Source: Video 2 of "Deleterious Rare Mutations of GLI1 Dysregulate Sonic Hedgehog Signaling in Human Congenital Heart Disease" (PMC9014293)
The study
The authors sequenced GLI1, GLI2 and GLI3, transcription factors of the Sonic hedgehog pathway, in children with congenital heart disease and in controls. They tested some GLI1 variants in cultured cells and by injecting human GLI1 plasmids into zebrafish embryos at the 1-2 cell stage.

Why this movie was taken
It is one of five videos (S1-S5) recording heart blood flow and beat rate in zebrafish after overexpression of wild-type human GLI1. The fish appears to be the Cmlc2-mCherry strain, in which red marks heart muscle; blood itself is not labelled. Matching stills in the paper were taken 72 h after injection on an Olympus IX83 inverted fluorescence microscope. Single panel, red channel only. The frame interval is not stated; the printed bar reads 100 pixels, with no length in µm given. The file is matched to S2 by its number.

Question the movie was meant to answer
What do the shape and beating of the heart chambers look like in an embryo given extra wild-type human GLI1?

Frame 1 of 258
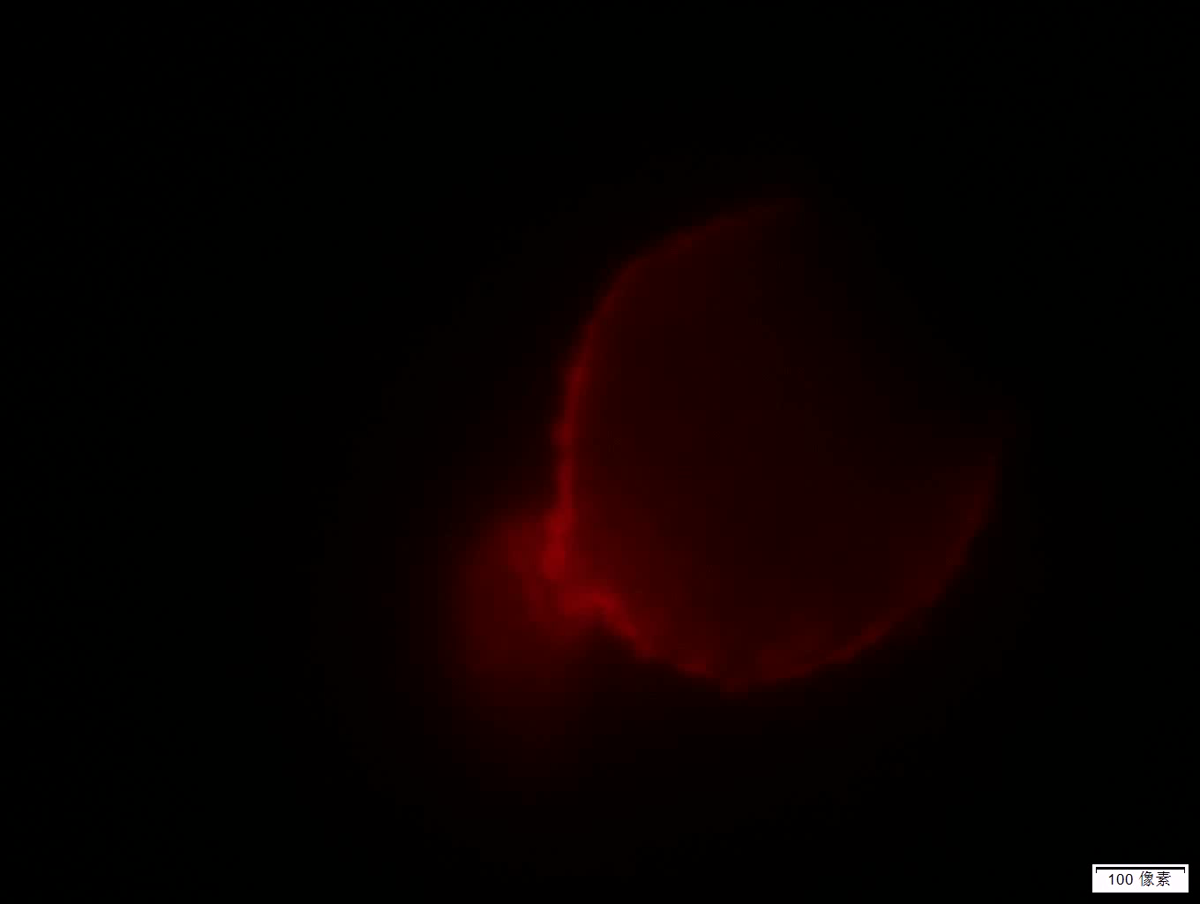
The embryonic zebrafish heart is a two-chambered pump: the atrium fills from the sinus venosus, contracts, and pushes blood through the atrioventricular canal into the ventricle, which ejects it into the outflow tract. Each beat normally starts with pacemaker cells at the venous pole, spreads across the atrium, pauses at the canal, then activates the ventricle. In cardiomyocytes, the cmlc2 (myl7) promoter drives mCherry, so the muscle wall is visible while blood is not; flow can only be inferred from wall motion. GLI1 is a transcriptional activator in Hedgehog signalling, which in other work helps set cardiomyocyte number and heart patterning. The movie asks how chambers formed with extra human GLI1 are shaped and contract.

Here the myocardium appears to enclose one large, rounded chamber with a thin wall, seen edge-on as a narrow mCherry rim around a dim interior. At one side the wall folds inward and brightens, where a fainter, out-of-focus lobe adjoins it. This is probably the atrioventricular junction with the second chamber at another depth, though chamber identity is uncertain, and a yolk-surface contribution to the rim cannot be excluded. The large outline could mean filling or dilation; one frame, without a control or micrometre scale, cannot tell.

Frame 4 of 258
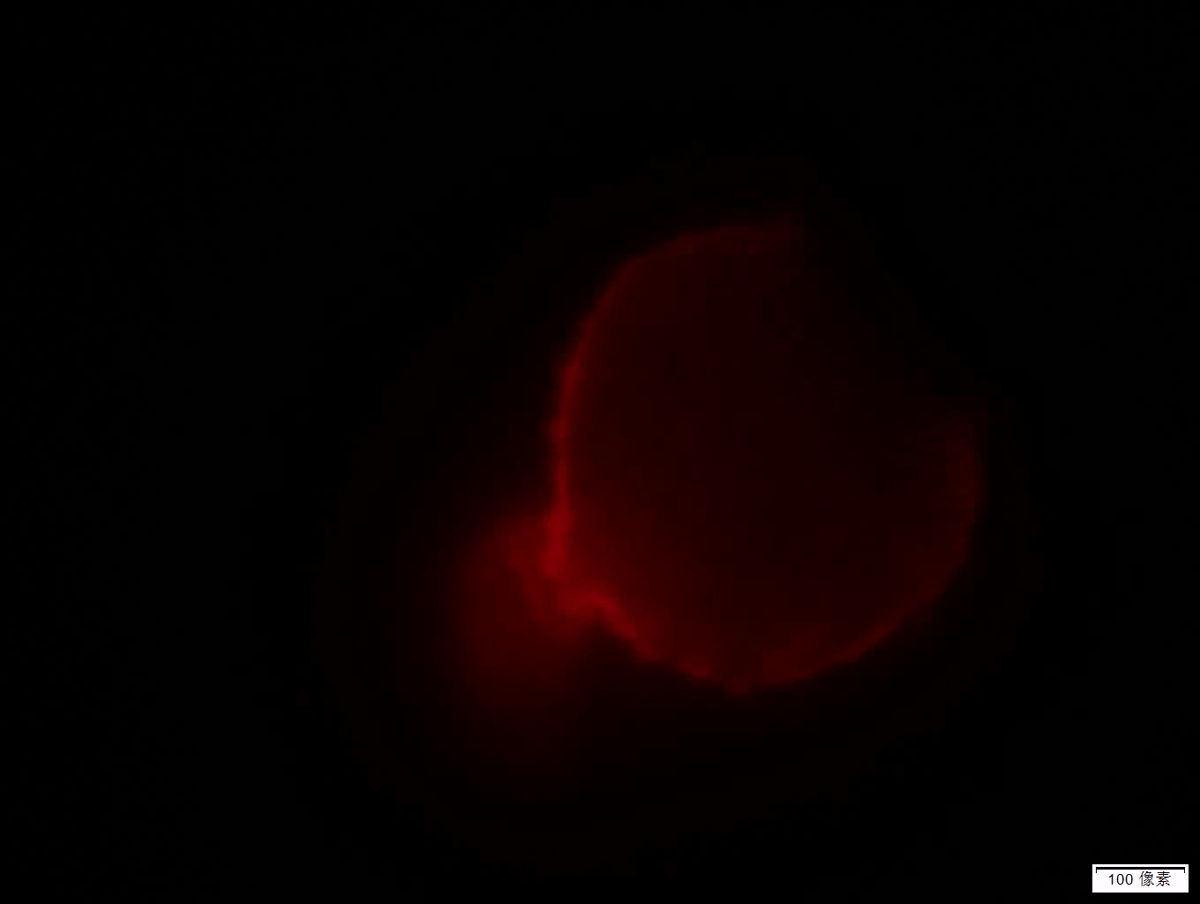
The chamber begins to contract, and the muscle farthest from the junction shortens first. The wall is essentially unchanged up to frame 3, consistent with the end of filling, although frame 2 only repeats frame 1. Then, within one frame step, both free ends of the rim, on either side of the unlabelled gap, pull inward. The bright fold barely moves, which argues against drift of the whole embryo. The long wall next to the fold bows slightly outward, by about 1% of the chamber's width, perhaps because it is still relaxed and takes up the rising pressure.

In cardiomyocytes generally, the action potential triggers calcium release and myosin-driven shortening, so an uneven start like this probably traces the path of electrical activation. If the fold is the atrioventricular junction, a start at the opposite end fits an atrium activated from the sinus venosus, with the gap perhaps near the inflow. This makes atrium the likelier identity, and yolk surface a less likely source of the moving rim.

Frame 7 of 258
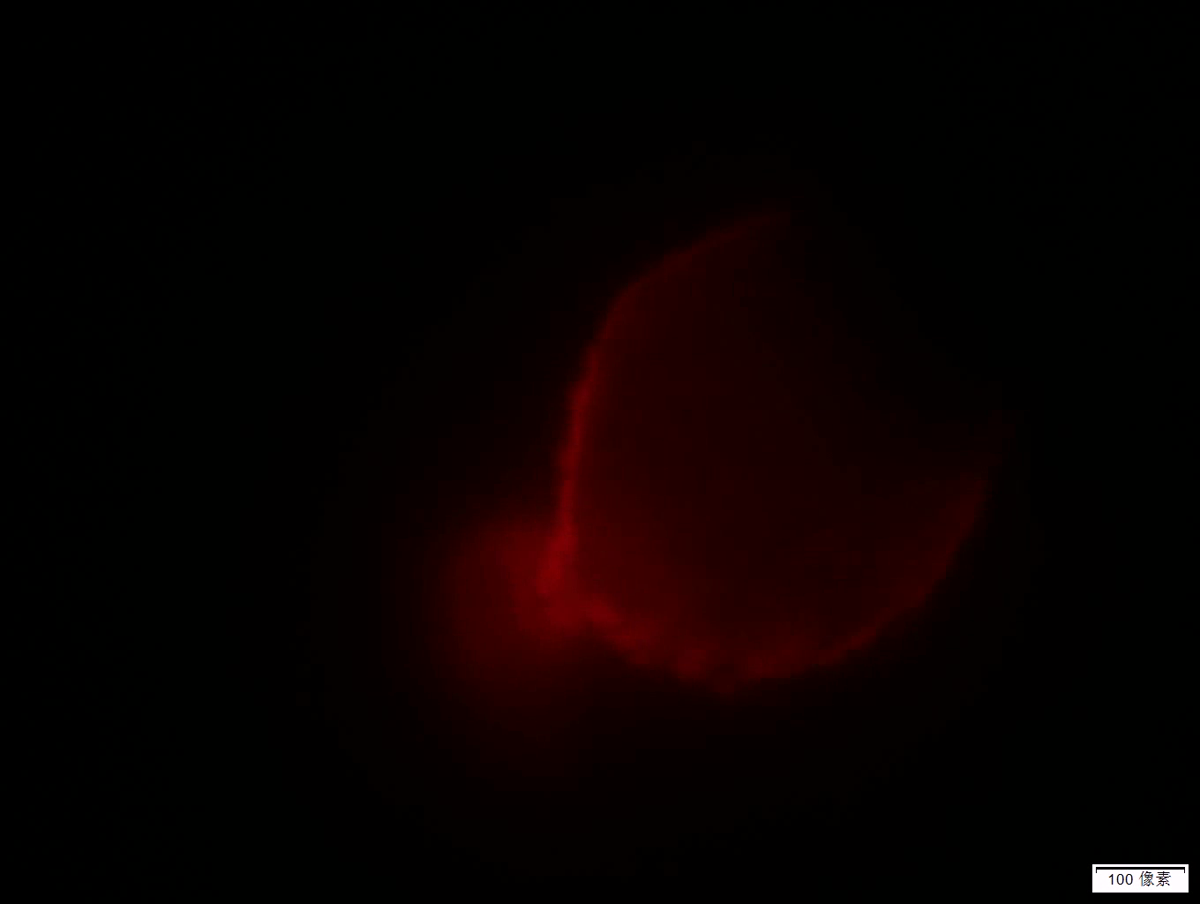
The contraction sweeps through the chamber as a wave toward the fold, and relaxation follows the same route. First the free walls beside the unlabelled gap flatten inward. Next the muscle flanking the fold shortens: its mCherry rim thickens and brightens, and the lower wall lifts, while the far walls are already bowing outward again. By the current frame the near wall has thinned and the lower wall has dropped back, so the chamber is re-expanding, though not yet as round as before.

This order supports cell-to-cell spread of excitation, normally through gap junctions, and strengthens the atrial reading: such a wave would drive blood toward the canal. Junctional tissue shifts toward the dim lobe early in the wave, and the lobe later looks broader, which may reflect ventricular filling, though defocus could contribute. The chamber never becomes small in this plane, so emptying may be partial, but so few frames per beat could miss the true minimum.

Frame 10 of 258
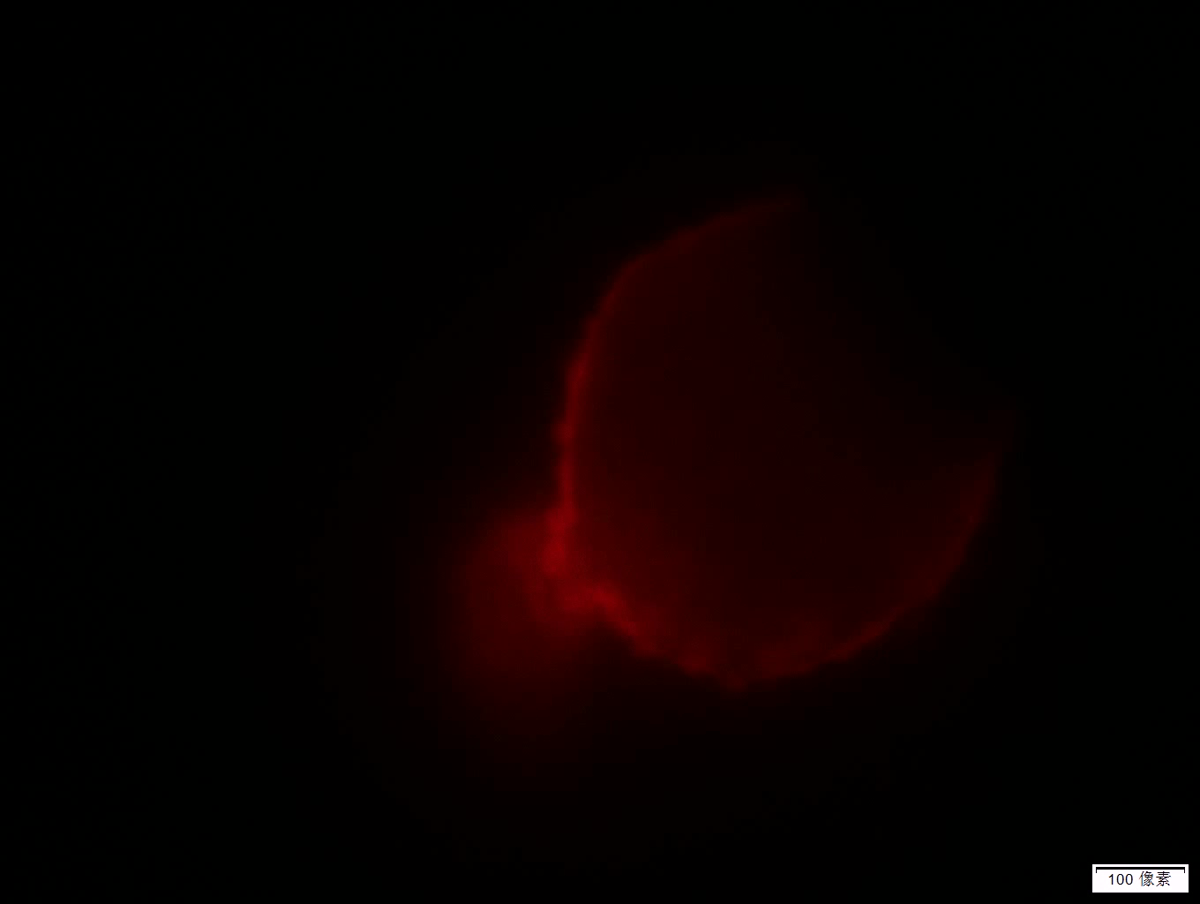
The chamber, probably the atrium, is now in its filling phase, relaxing gradually over these three frames, whereas its contraction began abruptly. The free walls beside the unlabelled gap keep spreading outward, and the muscle between them and the fold becomes a thinner, smoother mCherry line. In heart muscle generally, cardiomyocytes relax as calcium is pumped back into the sarcoplasmic reticulum and cross-bridges release. Venous blood would then stretch the wall, although no flow is visible here.

As this chamber enlarges, the dim lobe draws in slightly, mainly by the current frame, and the bright junctional tissue shifts away from it toward the chamber interior. This opposite timing fits a ventricle contracting after the atrium, following a conduction delay at the canal, and modestly supports the two-chamber reading. The lobe is out of focus, however, so its narrowing could also reflect movement in depth, or the junction being pulled by the refilling wall.

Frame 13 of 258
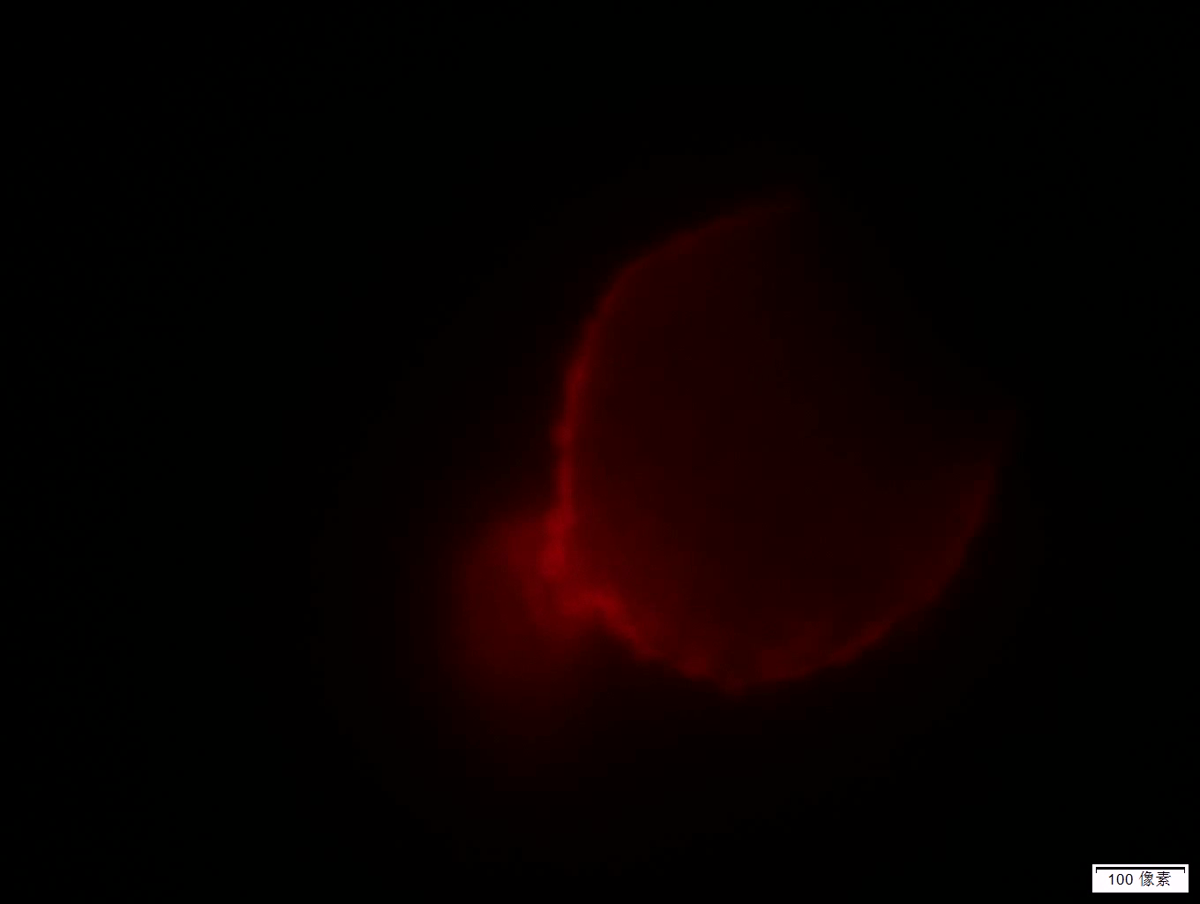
The probable atrium has reached a plateau late in filling: at frame 13 its muscle is relaxed and its outline matches that at frame 10 to within about 1%, with no new inward pull at the free walls beside the gap. Frames 11 and 12 only repeat frame 10, so the plateau rests on two independent views rather than four. Most of the re-expansion was therefore over by frame 10, and what remains is probably slow venous inflow into an already stretched chamber. In zebrafish hearts generally, pacemaker cells at the venous pole drift toward threshold during this pause. No second contraction has begun nine frames after the first, so one cycle lasts longer than that, though without a frame interval it gives no heart rate.

The junctional muscle at the bright fold is also at rest, shifting by well under 1% of the chamber's width since frame 10. The dim lobe barely changes too, so no separate ventricular relaxation can be made out in this pause.

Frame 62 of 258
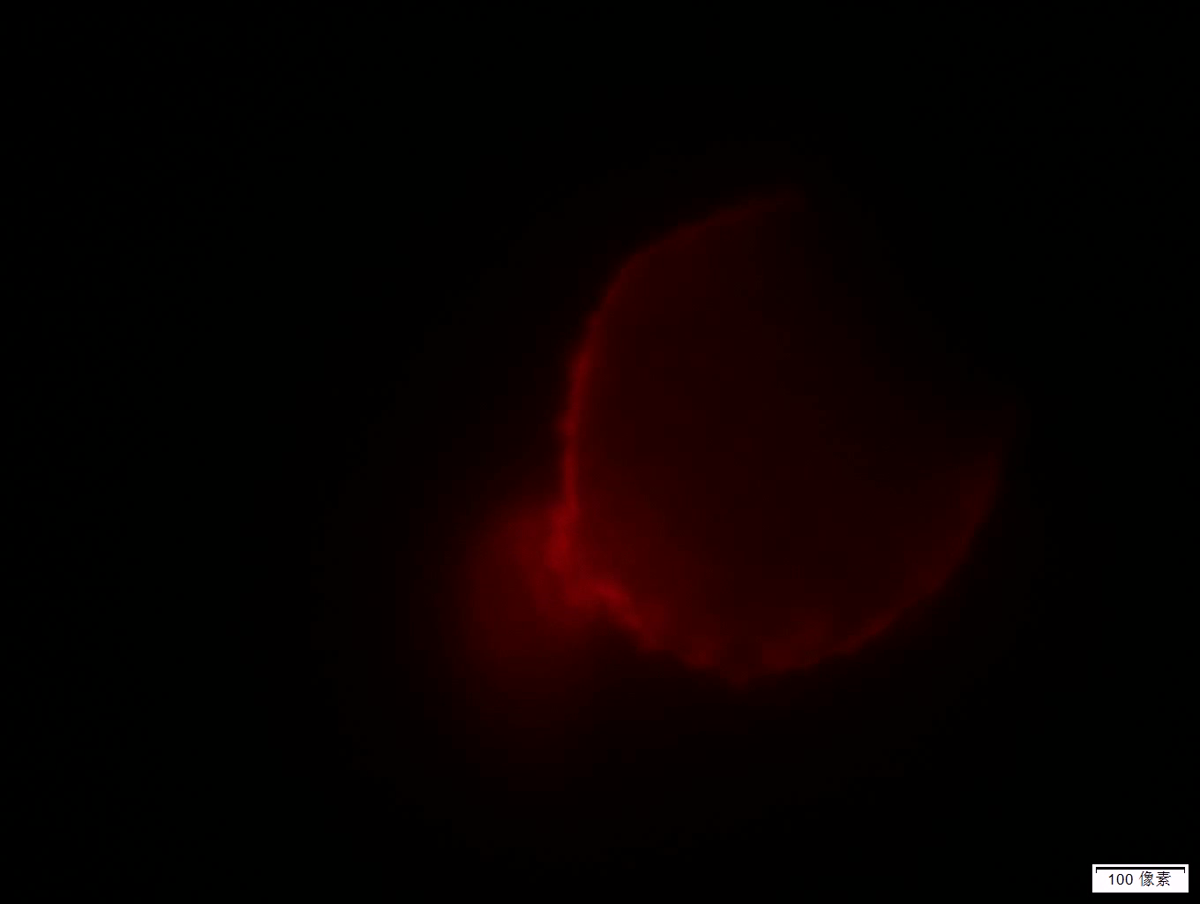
The probable atrium keeps a steady, repeating beat. Since frame 13 it has contracted four times, first seen at frames 17, 30, 40 and 52, and it is now again relaxed and nearly full. Its relaxed width matches frame 13 to within about 2%, so there is no sign of progressive dilation or weakening. The intervals of 12, 13, 10 and 12 frames fit one pacemaker near 12 frames per cycle; repeated frames blur each onset by a frame or more, so the 13 and 10 need not be real rhythm changes. The beat at frame 30 looks small because it is caught only late, with the muscle near the fold thick and the free walls already recovering.

The latest contraction follows the earlier route. At frame 52 the free walls have straightened inward, narrowing the presumed inflow end by about a fifth, which would help direct blood toward the canal. By 55 the lower wall beside the fold is thick while the free walls are re-expanding. Most of the refilling is over by about 59.

The inward fold flattens during contraction and sharpens again by 57-59, probably as the filling atrium bulges around a narrower canal. The lobe remains too defocused to show ventricular performance, and nothing here isolates an effect of GLI1.

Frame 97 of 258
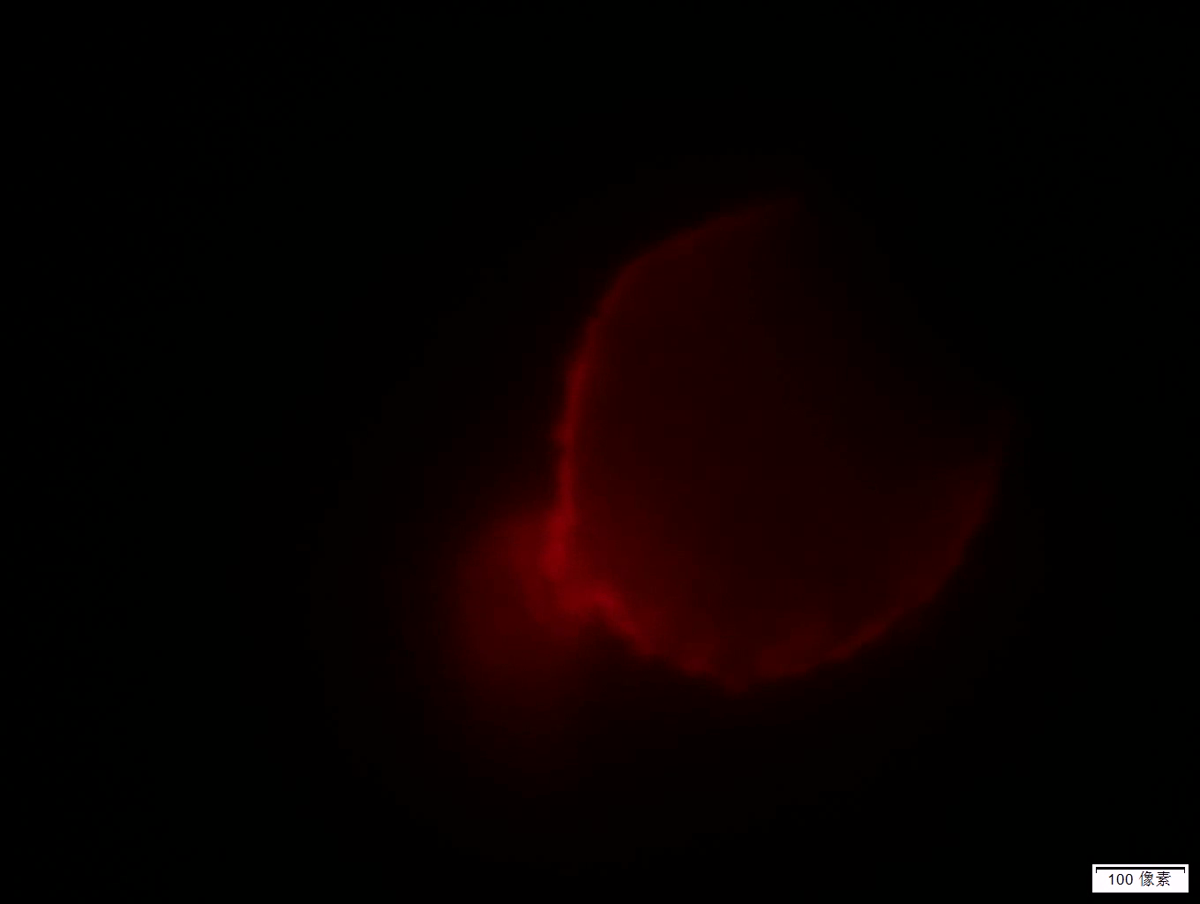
The probable atrium keeps the same beat, with no visible dilation or weakening: at frame 97 it is again relaxed and largely refilled, with much the same rim thickness and mCherry brightness as before. Contractions start near frames 67, 79 and 91, so the interval stays mostly around 12 frames, with one of about 15 after the beat at 52.

The latest beat catches the wave early. At frame 91 the muscle beside the presumed inflow is strongly drawn in, kinking the lower free wall, while the wall next to the fold bows outward by about 3% of the chamber's width and the junction is pushed toward the dim lobe by about 10%. The still-relaxed muscle is probably stretched by displaced blood, which strengthens the slight bulge suspected near frame 4. The next new view, frame 92, already shows both free walls mostly re-expanded and the fold flattened, so the stage when muscle beside the fold shortens fell between views. The beats near 67 and 79 do show it, with that wall thick and bright at frames 68 and 80. The fold sharpens again by 96-97.

Between beats the relaxed heart also shifts slightly back and forth toward the lobe, by 1-2% of its width, for instance at frames 86 and 89. This is probably movement of the embryo or tugging on the heart, and it is much smaller than the displacement during contraction.

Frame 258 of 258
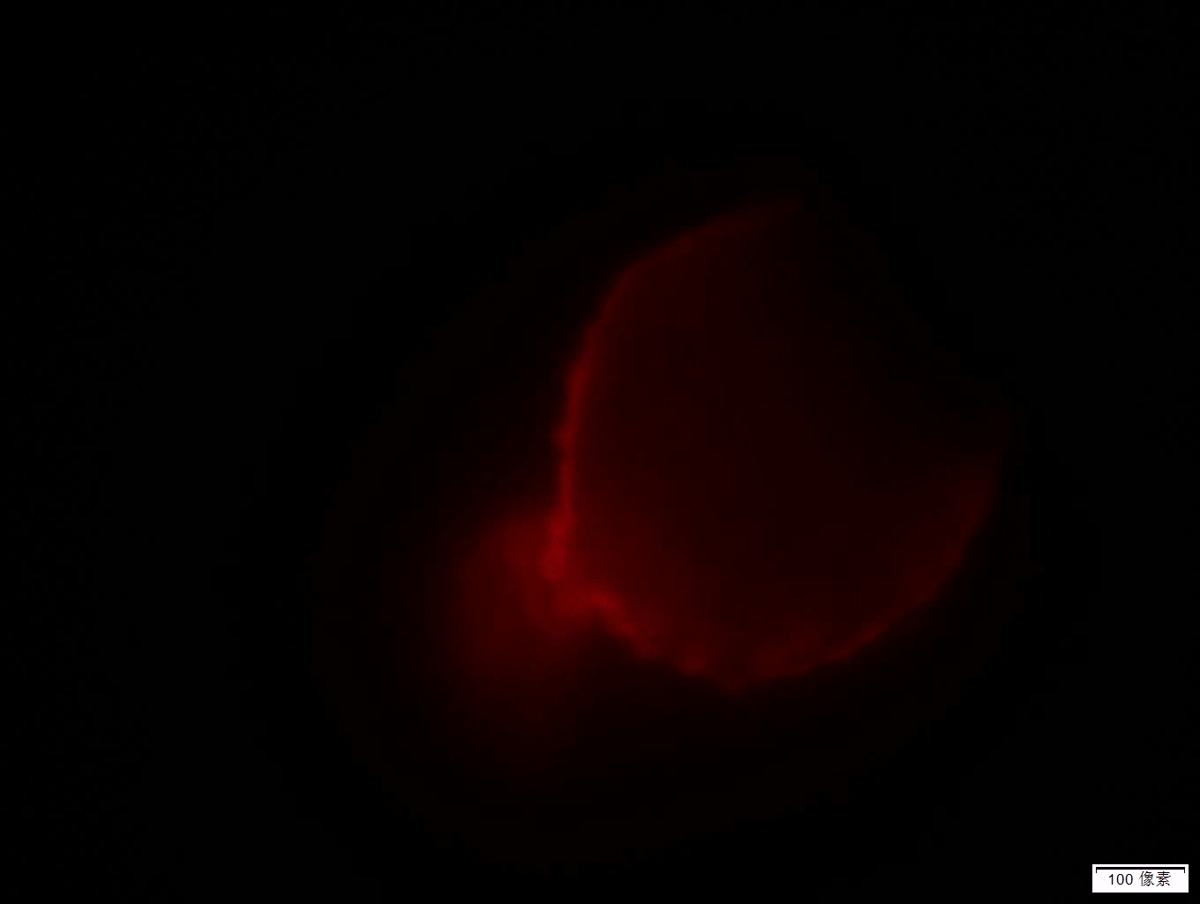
The probable atrium ends the movie as a coordinated pump, with wall shape at frame 258 close to that at the same phase near frame 97 and relaxed width unchanged to within about 1%, so its muscle shows no progressive dilation or fatigue. It has contracted 13 times since the beat at 91, without a missed beat. Intervals are mostly 12 frames, with three of 14 between frames 126 and 168, then a steady 12 up to the last contraction at frame 252.

In that last beat the free walls draw in within one frame step, narrowing the inflow end by about a quarter but the part near the fold by only about 5%, while junctional tissue is pushed toward the dim lobe and spreads into looser strands, perhaps as the canal is stretched open by blood. Frames 253 and 254 only repeat 252, so how long the muscle stays shortened is unknown. By 255 the muscle beside the fold is thick as the free walls recover, so activation still sweeps from presumed inflow to canal. Refilling restores the sharp fold by 258.

This embryo thus has a large, thin-walled chamber with ordered contraction but apparently partial emptying. Ventricular function, absolute heart rate and any GLI1 effect remain unresolved without sharper focus, timing and controls.

